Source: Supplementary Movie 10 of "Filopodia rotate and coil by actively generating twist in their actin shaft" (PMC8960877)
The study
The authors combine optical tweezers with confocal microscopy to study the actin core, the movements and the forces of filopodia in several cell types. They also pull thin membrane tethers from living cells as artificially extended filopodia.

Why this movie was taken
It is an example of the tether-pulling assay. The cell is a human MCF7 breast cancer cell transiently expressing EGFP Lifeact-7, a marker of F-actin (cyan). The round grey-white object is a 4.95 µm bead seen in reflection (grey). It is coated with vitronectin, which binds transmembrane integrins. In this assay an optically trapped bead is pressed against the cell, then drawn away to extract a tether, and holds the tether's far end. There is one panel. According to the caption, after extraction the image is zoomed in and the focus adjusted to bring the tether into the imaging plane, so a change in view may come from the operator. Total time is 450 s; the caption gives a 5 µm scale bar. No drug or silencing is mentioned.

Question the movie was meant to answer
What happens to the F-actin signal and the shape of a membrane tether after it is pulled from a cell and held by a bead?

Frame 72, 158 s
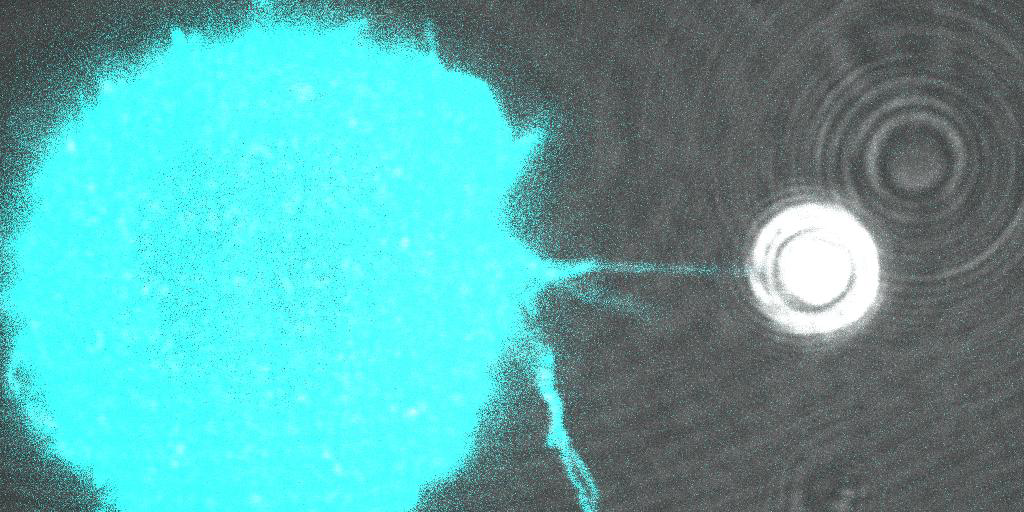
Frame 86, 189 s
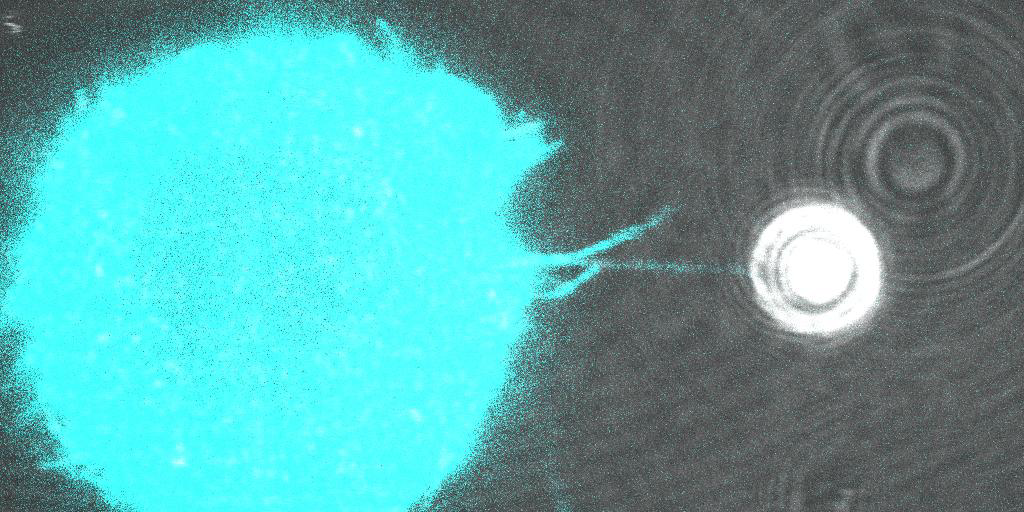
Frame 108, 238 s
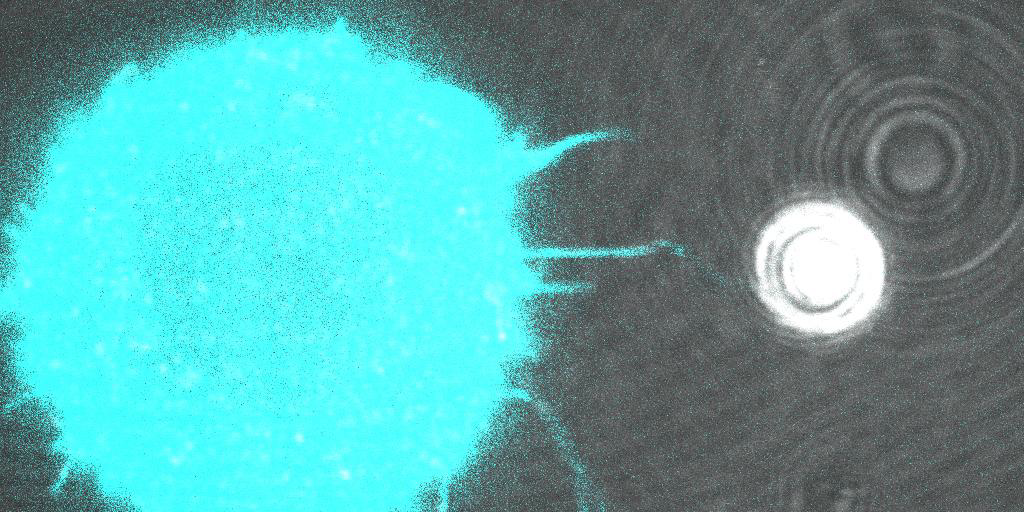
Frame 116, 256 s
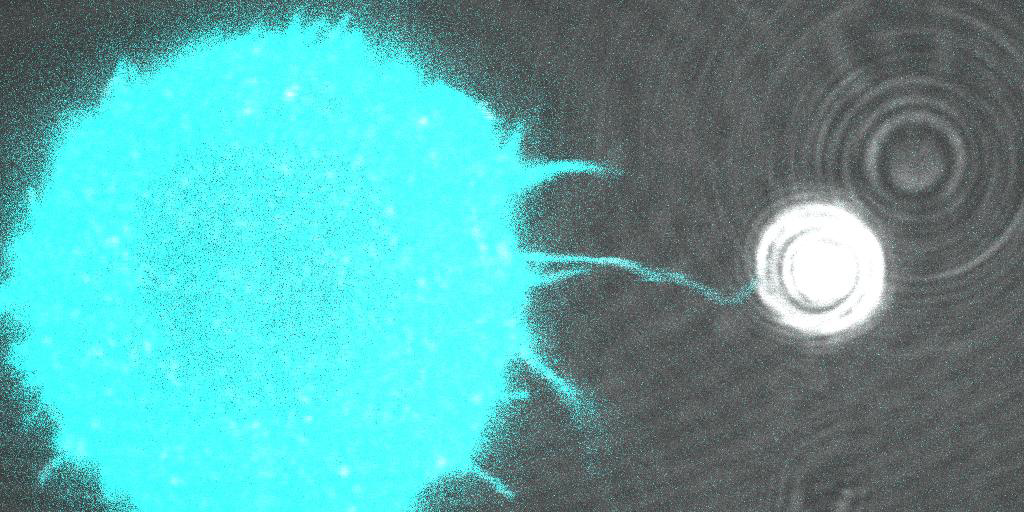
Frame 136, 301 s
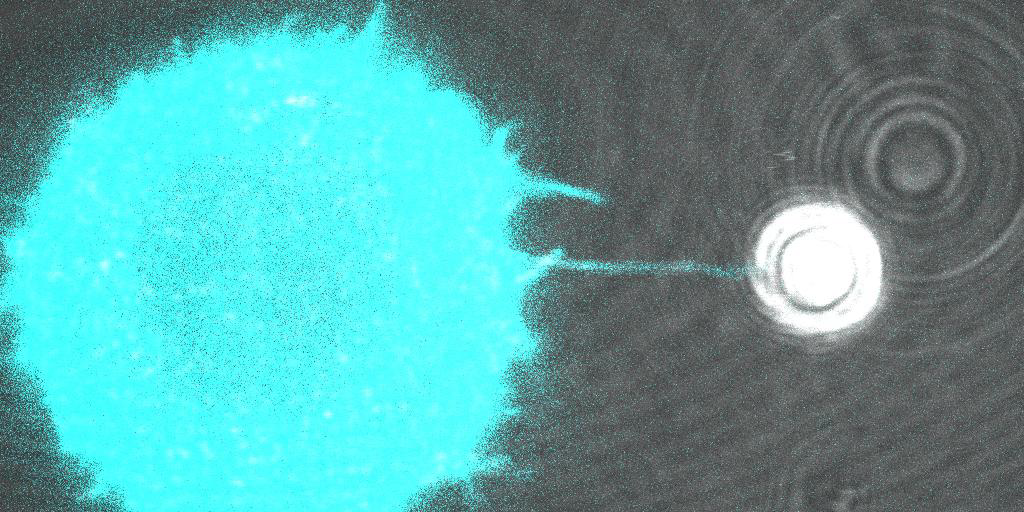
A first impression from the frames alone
A neighbouring filopodium swings onto the tether, is not seen separately again, and may become its actin core. Seen: at 178-192 s an actin-rich filopodium with a free tip stands at an angle above a straight, weakly labelled tube. By 205 s it has aligned with the tube. At 218 s there is one arched line to the bead with no straight tube beneath it, and the free tip is not clearly seen apart from the tether again. The strong Lifeact stretch at 229-243 s is about the length of the former filopodium. Known: membrane tubes can coalesce, and filopodia adhere to membrane. Inference: the tether may gain actin by zipping with, or being entered by, a ready-made filopodial bundle, not only by polymerization from its root. This would make lateral capture a route of actin entry in tether assays. Alternatives are reversible adhesion side by side, or a straight tube lying out of focus.

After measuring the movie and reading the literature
A swinging filopodium captures a pulled membrane tether
Once, on one tether of one breast cancer cell, a free finger-like protrusion swung onto a thin membrane tube held by a bead and then moved with it as a single line while the pull on the bead eased; whether the membranes joined, and whether the tube kept the protrusion's actin, is untested.

What cannot be tested here comes first. The movie has one optical plane and no membrane dye, so it cannot show whether two tubes became one, or whether actin passed between them. The event was counted once, on one tether of one MCF7 cell; the five other movies opened contain no comparable encounter.

What is seen is clear. In frames 79-88 a bright, free-tipped filopodium stands above a straight, dim tube, and profiles show two ridges. At about frame 90 (198 s) it comes down on the tube, and from frame 92 a single line runs to the bead. The tube was not merely hidden: when the line arches upward in frames 94-99 the tube's old position is empty, where it had read about 280-330 units, and the dim stretch beyond the filopodium's former tip is carried along.

In the same interval the bead steps away from the cell by 2.7 px, the largest of 202 steps, while the fixed ring pattern holds still. Outward motion of a trapped bead suggests that the tether's pull fell. A second actin strut that had met the tether near the cell loses its junction at about the same time. I infer that the proximal attachment changed hands. The order is unresolved at 2.2 s per frame, and bead steps of 1.1-1.9 px occur without capture, so the step alone proves little.

Several measurements go against the stronger reading. An earlier filopodium lay along this tether and later withdrew, and the capturing filopodium had crossed the tether's line in frames 74-78 without staying. The joined line is dimmer than the sum of its parts. In frames 110-112 the bright line seems to end short of the bead. The extra proximal signal is gone by frames 119-135 (605 against 560 before capture), and the distal rise is modest against frames 60-70. The display is clipped. So capture is likely, fusion is open, and a lasting actin core from the filopodium is not supported.

In the parts read, the source paper uses the movie only to say that tethers become dynamic like filopodia, and has actin recruited by the cell. Figures 1 (lower part) and 5 and Supplementary Fig. 14 show no lateral capture; Supplementary Figs 13 and 15 were not viewed. Filopodial collision is known from an abstract, tube coalescence from memory. This is a new case of a known kind, of value mainly as a caution for reading tether force traces.

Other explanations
1. SIDE-BY-SIDE ADHESION WITHOUT FUSION (about 0.5; a form of capture). For: a filopodium along this tether in frames 1-42 splayed its tip (frames 17-18) and withdrew by about frame 46. Against: no second shaft is resolved at mid-length after frame 92, but confocal resolution cannot exclude one.
2. STRAIGHT TUBE STILL IN PLACE BUT OUT OF FOCUS (about 0.05). Against: the old position reads zero while the distal tube is visible and displaced.
3. TETHER BROKE AND THE FILOPODIUM REACHED THE BEAD (about 0.07). For: the bead step, the almost invisible distal link at frame 91 and in frames 110-112. Against: a dim distal thread in frames 93-107 beyond the bright stretch.
4. THE LOWER STRUT LET GO, THE TETHER WENT SLACK AND FELL ON THE FILOPODIUM (about 0.4, not exclusive). Order cannot be settled at 2.2 s per frame.
5. LATER ACTIN CHANGE IS ORDINARY POLYMERIZATION AND FLOW WITHIN THE TETHER (about 0.6). For: the paper says tethers recruit F-actin by themselves; Lifeact was in this tether before capture.
6. FOCUS, DISPLAY OR BLEACHING. Cannot make the joint displacement, but can affect intensities: 34% of sampled cell pixels are saturated, cell signal falls about 8% over the movie.

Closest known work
The only paper opened is the source, PMC8960877. Same: assay, movie, actin filling, buckling and traction. Left as new against it: a neighbouring filopodium joining the tether, with an outward bead step, in 1 event.
Not opened, abstract or opening only: PMC13578904 (actin growth and retraction with correlated contraction in nanotubes pulled from axons; no neighbour mentioned). PMC7296148 (lateral drift and collisions of filopodia; no bead-held tether). PMC2910478 (truncated, mentions lateral filopodia). PMC6689027 (force on filopodia through trapped beads gives sustained growth).
From memory, untested: coalescence of membrane tethers at Y-junctions (Cuvelier and colleagues, 2005); searched for, not returned.
Novelty is therefore judged without having read the nearest mechanical work.

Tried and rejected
Tube left behind out of focus: rejected by zero residual with a positive control. Splices: frame differences are smooth. Stage drift as the cause of the bead step: rejected, ring pattern stable. Lasting gain of actin: not supported. Exact addition of the two intensities: not found, the joined line is about 72-84% of the sum at x=630-675. Bead step as a signature of capture: not specific, comparable steps occur elsewhere. Force in pN: not attempted, trap stiffness and centre for this movie not found. No further test or figure could be run at review because all 40 calls were used.

